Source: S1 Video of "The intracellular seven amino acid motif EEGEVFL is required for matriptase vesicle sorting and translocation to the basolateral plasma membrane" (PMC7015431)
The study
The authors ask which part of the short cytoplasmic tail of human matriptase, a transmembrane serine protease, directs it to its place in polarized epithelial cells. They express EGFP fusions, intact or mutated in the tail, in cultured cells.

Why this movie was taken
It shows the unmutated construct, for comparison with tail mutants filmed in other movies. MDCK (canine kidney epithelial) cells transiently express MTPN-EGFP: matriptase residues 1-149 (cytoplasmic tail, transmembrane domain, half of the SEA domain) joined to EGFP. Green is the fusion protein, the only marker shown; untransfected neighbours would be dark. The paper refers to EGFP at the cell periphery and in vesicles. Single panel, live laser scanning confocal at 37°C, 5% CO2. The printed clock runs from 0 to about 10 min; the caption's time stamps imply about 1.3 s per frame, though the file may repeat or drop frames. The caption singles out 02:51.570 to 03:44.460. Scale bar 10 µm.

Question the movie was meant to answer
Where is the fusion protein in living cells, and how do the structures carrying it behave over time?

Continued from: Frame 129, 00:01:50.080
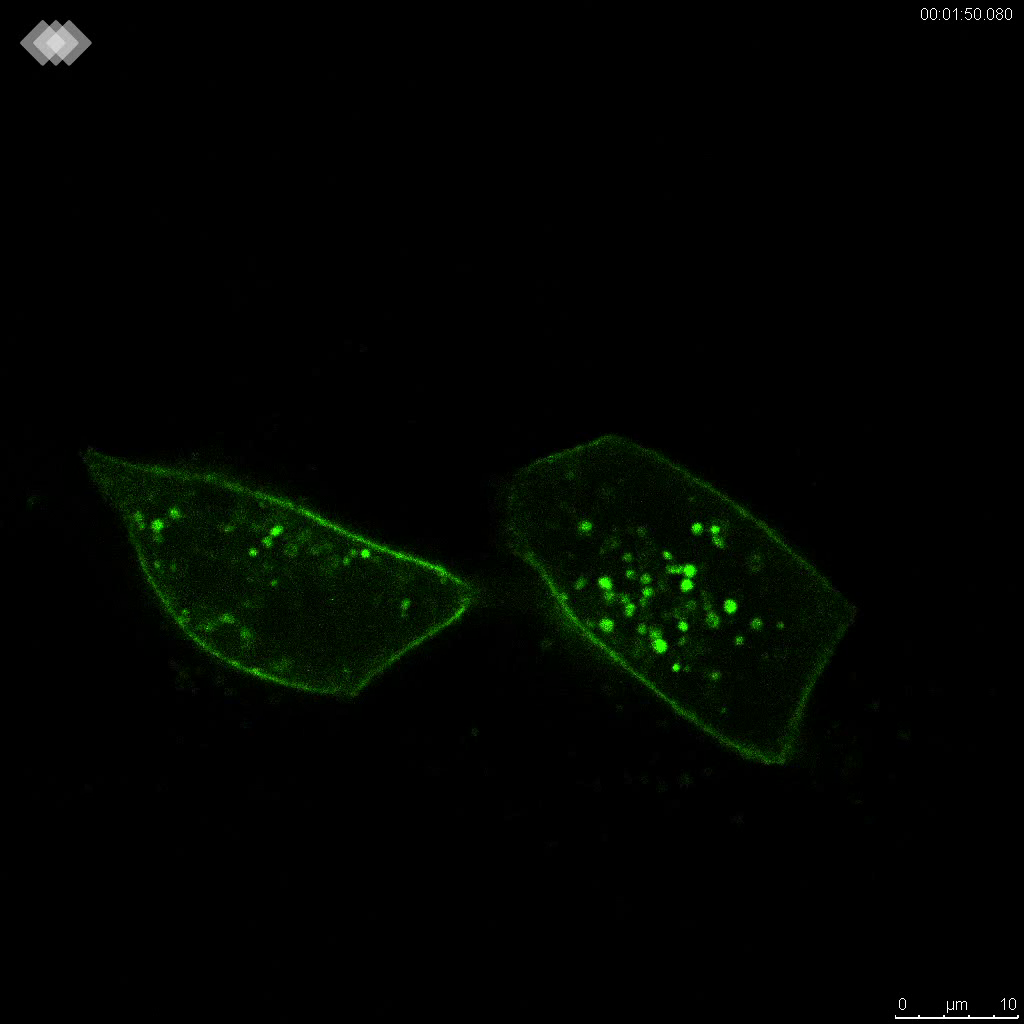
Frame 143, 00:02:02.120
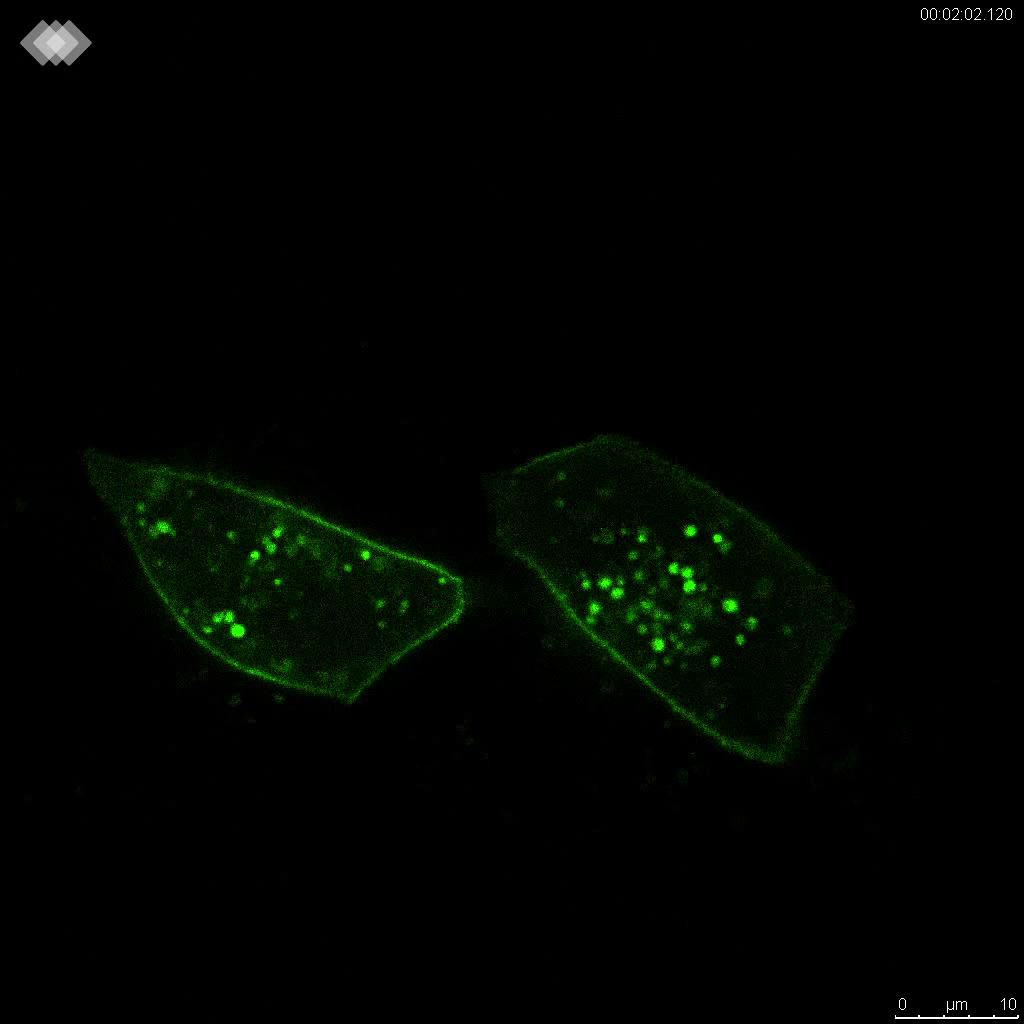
The left cell recovers a large, bright MTPN-EGFP vesicle near its lower border, so its earlier loss was probably a departure from focus and not delivery or degradation, if this is the same vesicle. It emerges within about 2 s where only haze lay, brightens by about 3.5 s and then stays almost still beside smaller vesicles. Synthesis or cargo loading would hardly fill an endosome that fast.

Beneath the upper border, the confined vesicle gains a neighbour that draws nearer without merging and is gone from its side by about 7 s. Small vesicles then scatter near the tip, and one ends just inside the membrane, with no visible fusion.

The left cell's tip turns from pointed to blunt, while the right cell's facing edge extends by nearly 1 µm and a vesicle behind it fades through haze. Membrane ruffling could reshape these edges, but both borders also dim by about a tenth, and a slight focal shift would explain all of these changes at once.

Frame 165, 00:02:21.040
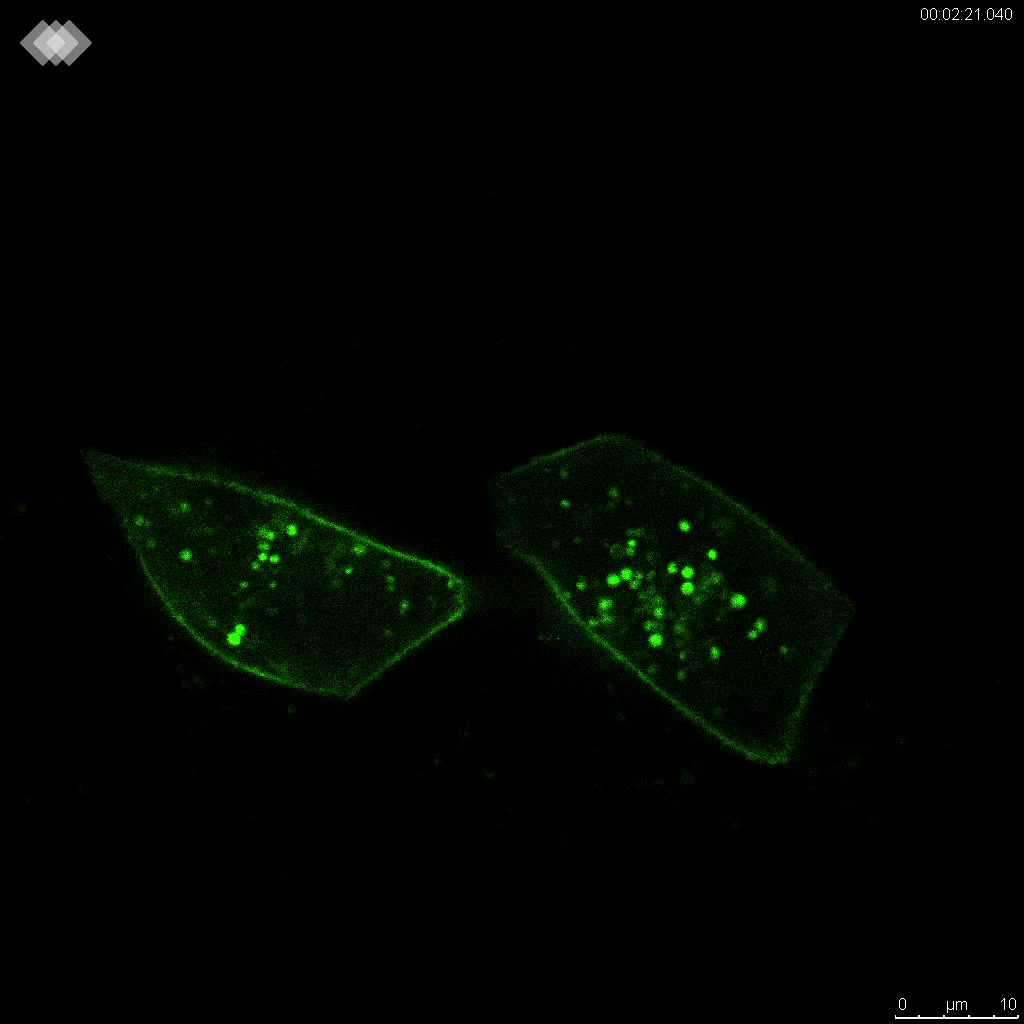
The left cell gathers its MTPN-EGFP vesicles near the lower border around the large bright one, ending with what looks like a close contact but not a clear fusion. The large vesicle barely moves while its smaller neighbours spread and regroup. In the last few seconds one comes to lie against it, giving a two-lobed body, and the others leave view. An earlier two-lobed body here came apart again, so this may be another temporary tether, though it could precede fusion.

That cell also parks a vesicle at its surface near the tip. It stays just inside the membrane, within about half a micron, until about 02:14, then shifts slightly tipward and lies in contact with the membrane by 02:18. It remains compact there, which suggests docking or a tethered endosome more than completed fusion. The older tip vesicle, deeper inside, blurs and sharpens in place. Beneath the upper border, the long-confined vesicle loses about half its brightness after about 12 s without moving far, most simply because it drifts out of focus.

The right cell's central pair keeps roughly 1.2 µm spacing, and the pair on its facing side has pivoted again, which strengthens the case for lasting tethers or shared caging. Both surface pools persist.

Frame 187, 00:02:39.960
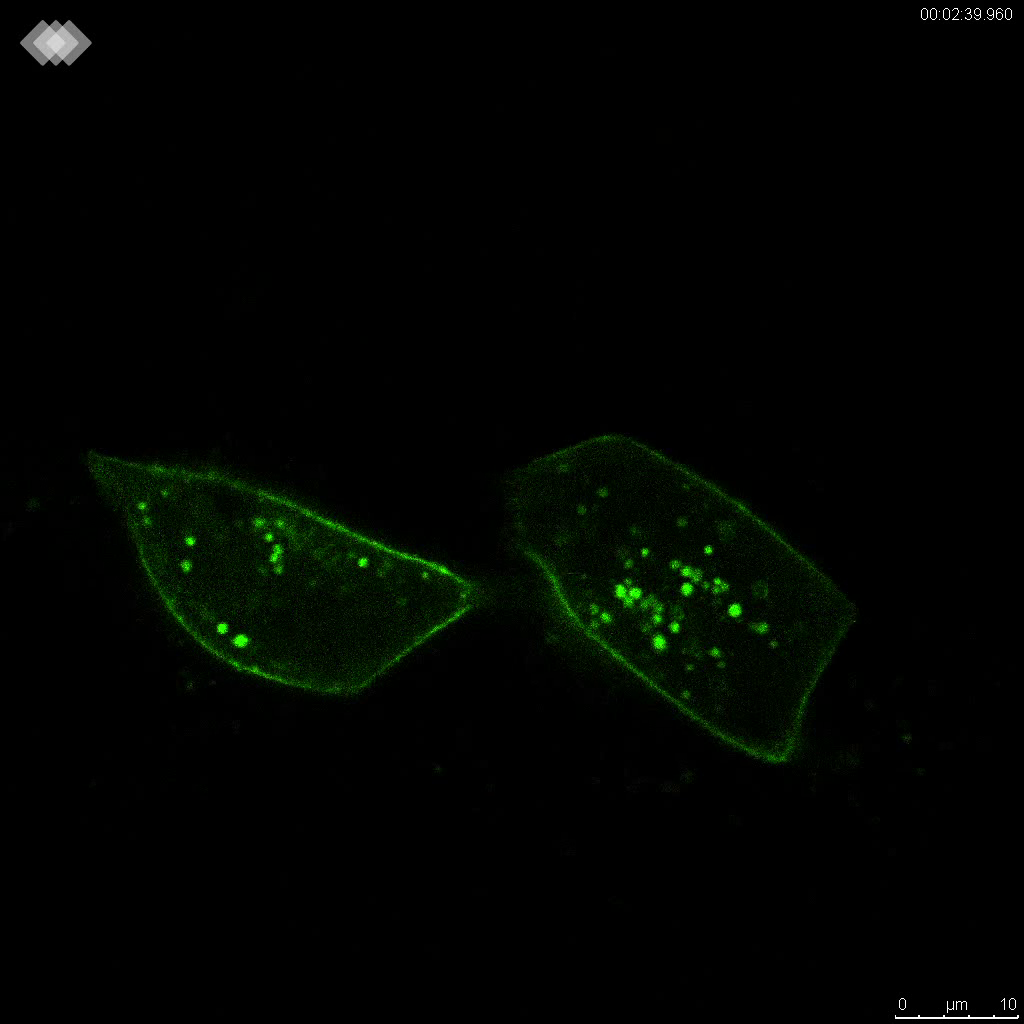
The left cell's two-lobed body near the lower border comes apart again, so close contact between MTPN-EGFP vesicles did not lead to fusion here. The pair stays together for most of the interval, then separates in the last few seconds to two bright vesicles nearly 2 µm apart. Reversible tethering would explain this, as would crowding on one cytoskeletal track.

Beneath the upper border, haze sharpens into a bright vesicle by about 14 s and then stays nearly still. If it is the earlier confined vesicle, it had left focus and not lost its cargo. The vesicle parked at the membrane near the tip leaves between 02:23 and 02:26. By 02:30 one of similar size lies about 2 µm inside, so it may have undocked and moved inward; the membrane shows no lasting local gain. The inner tip vesicle fades.

In the right cell, the facing-side pair keeps its spacing while shifting together by about 1 µm, which favours a shared tether or cage. A dim ring toward the right border again suggests a membrane around an unlabelled lumen.

The left tip becomes pointed, the right cell's facing edge draws back, and the left cell shows fewer sharp vesicles inside a brighter border. This reverses the earlier change, so focal drift fits better than lasting migration.

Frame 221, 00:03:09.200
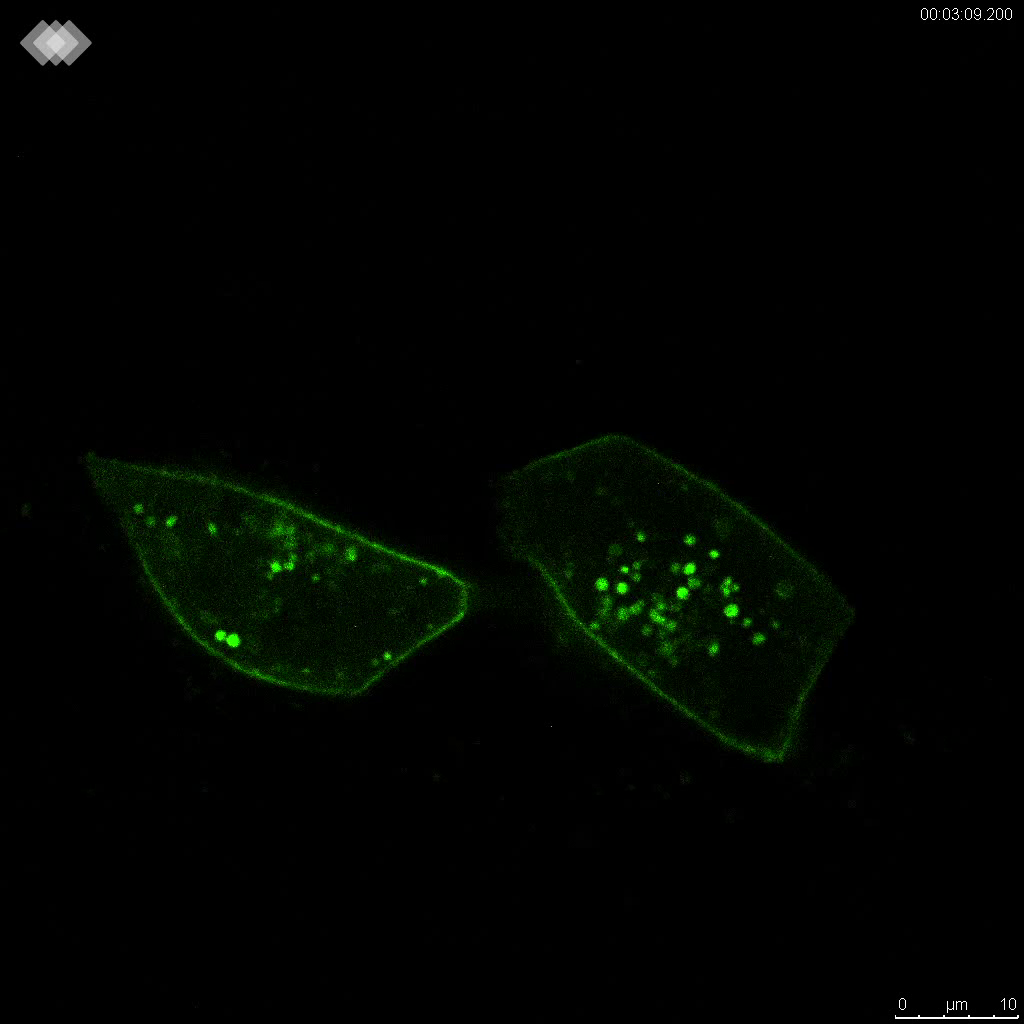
The left cell again has MTPN-EGFP vesicles along its short lower edge, so that strip of membrane is revisited by vesicles and its earlier clearing was not permanent. A vesicle sharpens by the lower corner at about 02:59, drops back by about half a micron and blurs; haze stays at that place to the end. By 03:04 a second one appears against the membrane nearly 4 µm closer to the tip, brightens over about 5 s and hardly moves. Because both places are occupied at once, these are most likely two vesicles, the second probably entering focus, and not one vesicle running along the edge. A dimmer companion lies beside the second at the end. None visibly fuses with the membrane.

Near the lower border, the two bright vesicles close from about 2 to 1 µm and touch again, which supports reversible contact.

In the right cell, both long-lived pairs now look wider, the central one nearly 2 µm apart. If identities hold, their tethers are looser than I suggested.

The left tip is blunt and the right facing edge extended again. This repeated, matched change favours focal drift. Both surface pools persist.

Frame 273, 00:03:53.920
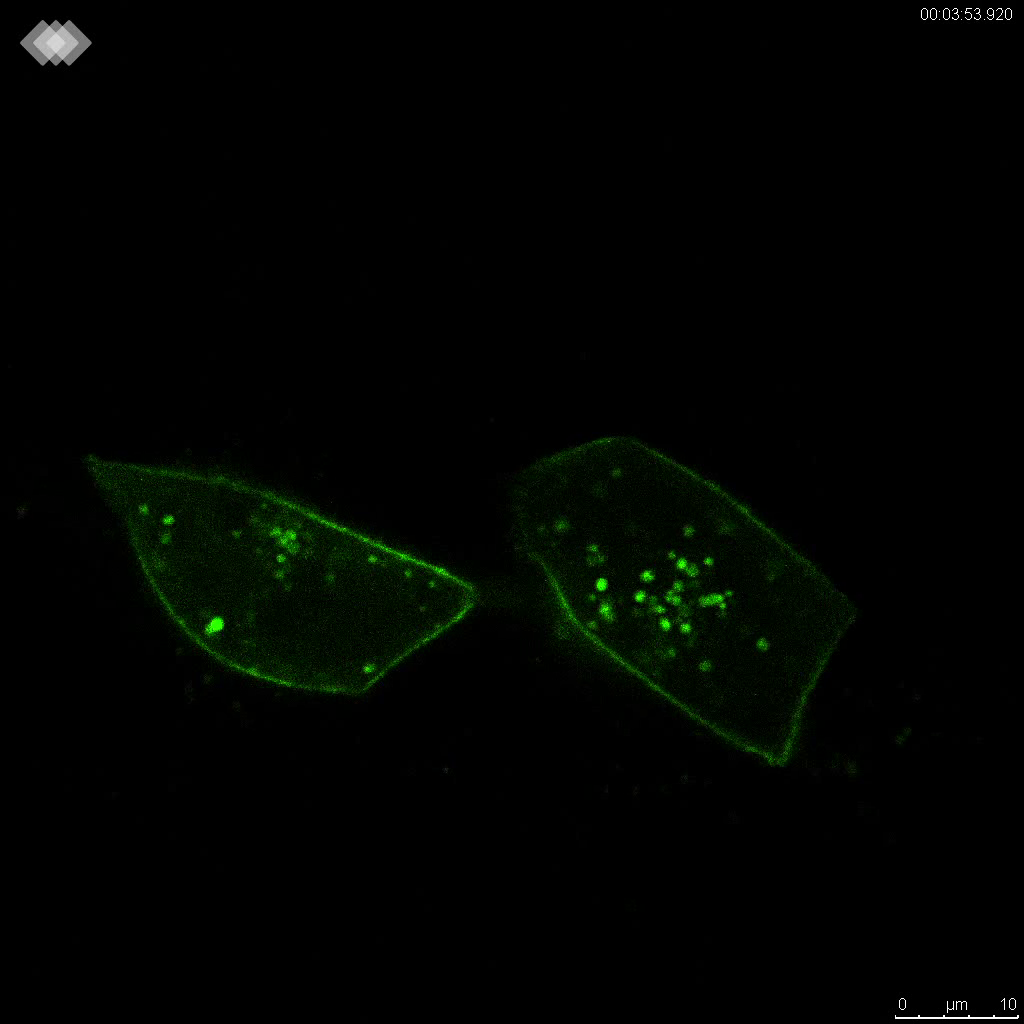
The left cell's two MTPN-EGFP vesicles near the lower border press together more tightly than before, yet part again within the interval, so this contact still looks reversible. They stay a resolved pair about 1 µm apart until about 03:33, look nearly single around 03:37-03:40, show two lobes again by 03:44, and end as one bright, slightly lobed body about 1.5 µm long. Overlap or close docking would explain the compact phases; the returning lobes argue against fusion at the first of them.

Along the short lower edge, a bright vesicle stays within less than 1 µm for nearly 30 s, then steps about 2 µm back toward the lower corner between 03:38 and 03:44 and stops. That averages nearly 0.4 µm/s, slow for a motor but possible for a short run or a sliding attachment. Its dimmer companion went ahead, reached the membrane at the corner by about 03:45 and is no longer distinct by 03:49, without local brightening of the membrane.

In the right cell, the facing-side pair is no longer recognizable: a bright vesicle remains near the original place without its partner, so its tether, if real, was not permanent. A rod-like body about 2 µm long in the centre could be a tubule or aligned vesicles. Both interiors dim while both borders brighten slightly and the right facing edge draws back, so a focal shift may hide some vesicles.

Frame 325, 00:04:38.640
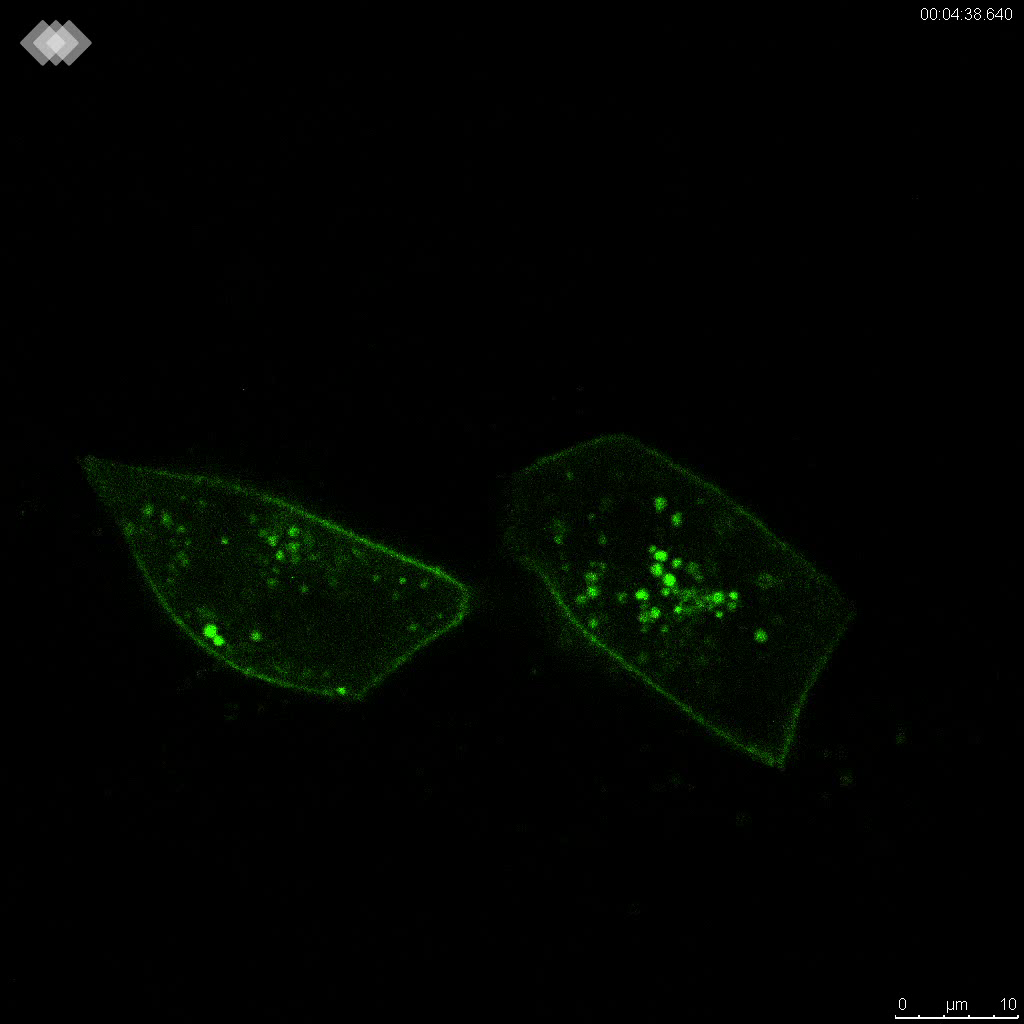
The left cell's two MTPN-EGFP vesicles near the lower border separate into distinct lobes, about 1 µm apart, for most of the interval, so their compact form keeps reversing. The lobes are clear from about 04:00 to 04:15, look nearly single at about 04:18-04:25, and are clear again by 04:33. A newcomer docking onto a fused body cannot be ruled out. A further vesicle ends some 3 µm away.

That cell also parks a vesicle at its surface. The bright vesicle on the short lower edge moves along the membrane to the lower corner, about 2.3 µm in 10 s, while another beside it blurs in place. By 04:06 a spot lies in line with the membrane just around the corner and holds within about 0.7 µm to the end, more than 30 s. It roughly doubles in brightness by 04:25, probably by coming into focus. Full fusion should let MTPN-EGFP spread along the membrane; the spot stays compact, which suggests docking or a tethered endosome.

In the right cell, the central rod is gone within 7 s and separate vesicles lie there later, favouring chance alignment over a stable tubule. Two vesicles are bright in its upper part by 04:25, one of them faintly visible before, then shift about 1-3 µm toward the central cluster in the last 7 s, possibly motor-driven. Both surface pools persist.

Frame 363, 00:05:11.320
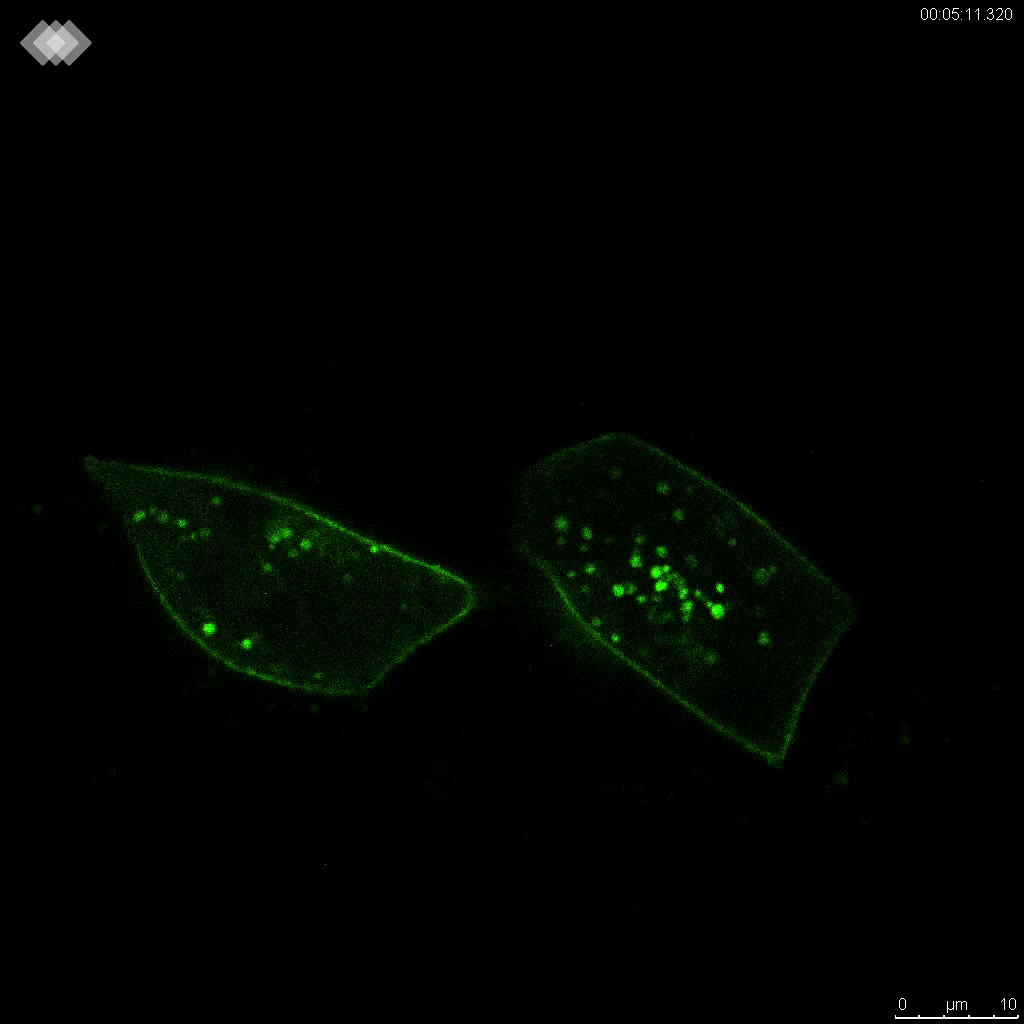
The left cell moves its surface-parked MTPN-EGFP vesicle around the lower corner, the nearest thing so far to a delivery event. It leaves its site by 04:47, follows the membrane on to the short edge, nearly 3 µm in 9 s, and by 04:54 is a dimmer spot in line with the membrane. It looks drawn out along the membrane at 04:56, is a spot again at 04:58, and is gone by 05:00. Fusion could do this, but the neighbouring membrane does not gain MTPN-EGFP and the local brightening lasts about 5 s, so loss of focus or detachment remains as likely.

The lower-border pair parts again, further evidence for reversible contact. By 04:52 one vesicle has stayed in place while the other has apparently moved some 2-3 µm away, next to the third vesicle. At the end a single bright body lies there, about 3 µm from the first. Fusion is possible, but one of the two could have left focus. By about 05:00 another bright spot lies in line with the upper border, where it stays within a quarter micron for at least 11 s.

In the right cell, an upper vesicle moves 1-2 µm away from the central cluster within 10 s, opposite to the earlier shift. If it is the same vesicle, this suggests bidirectional transport. Both surface pools persist.

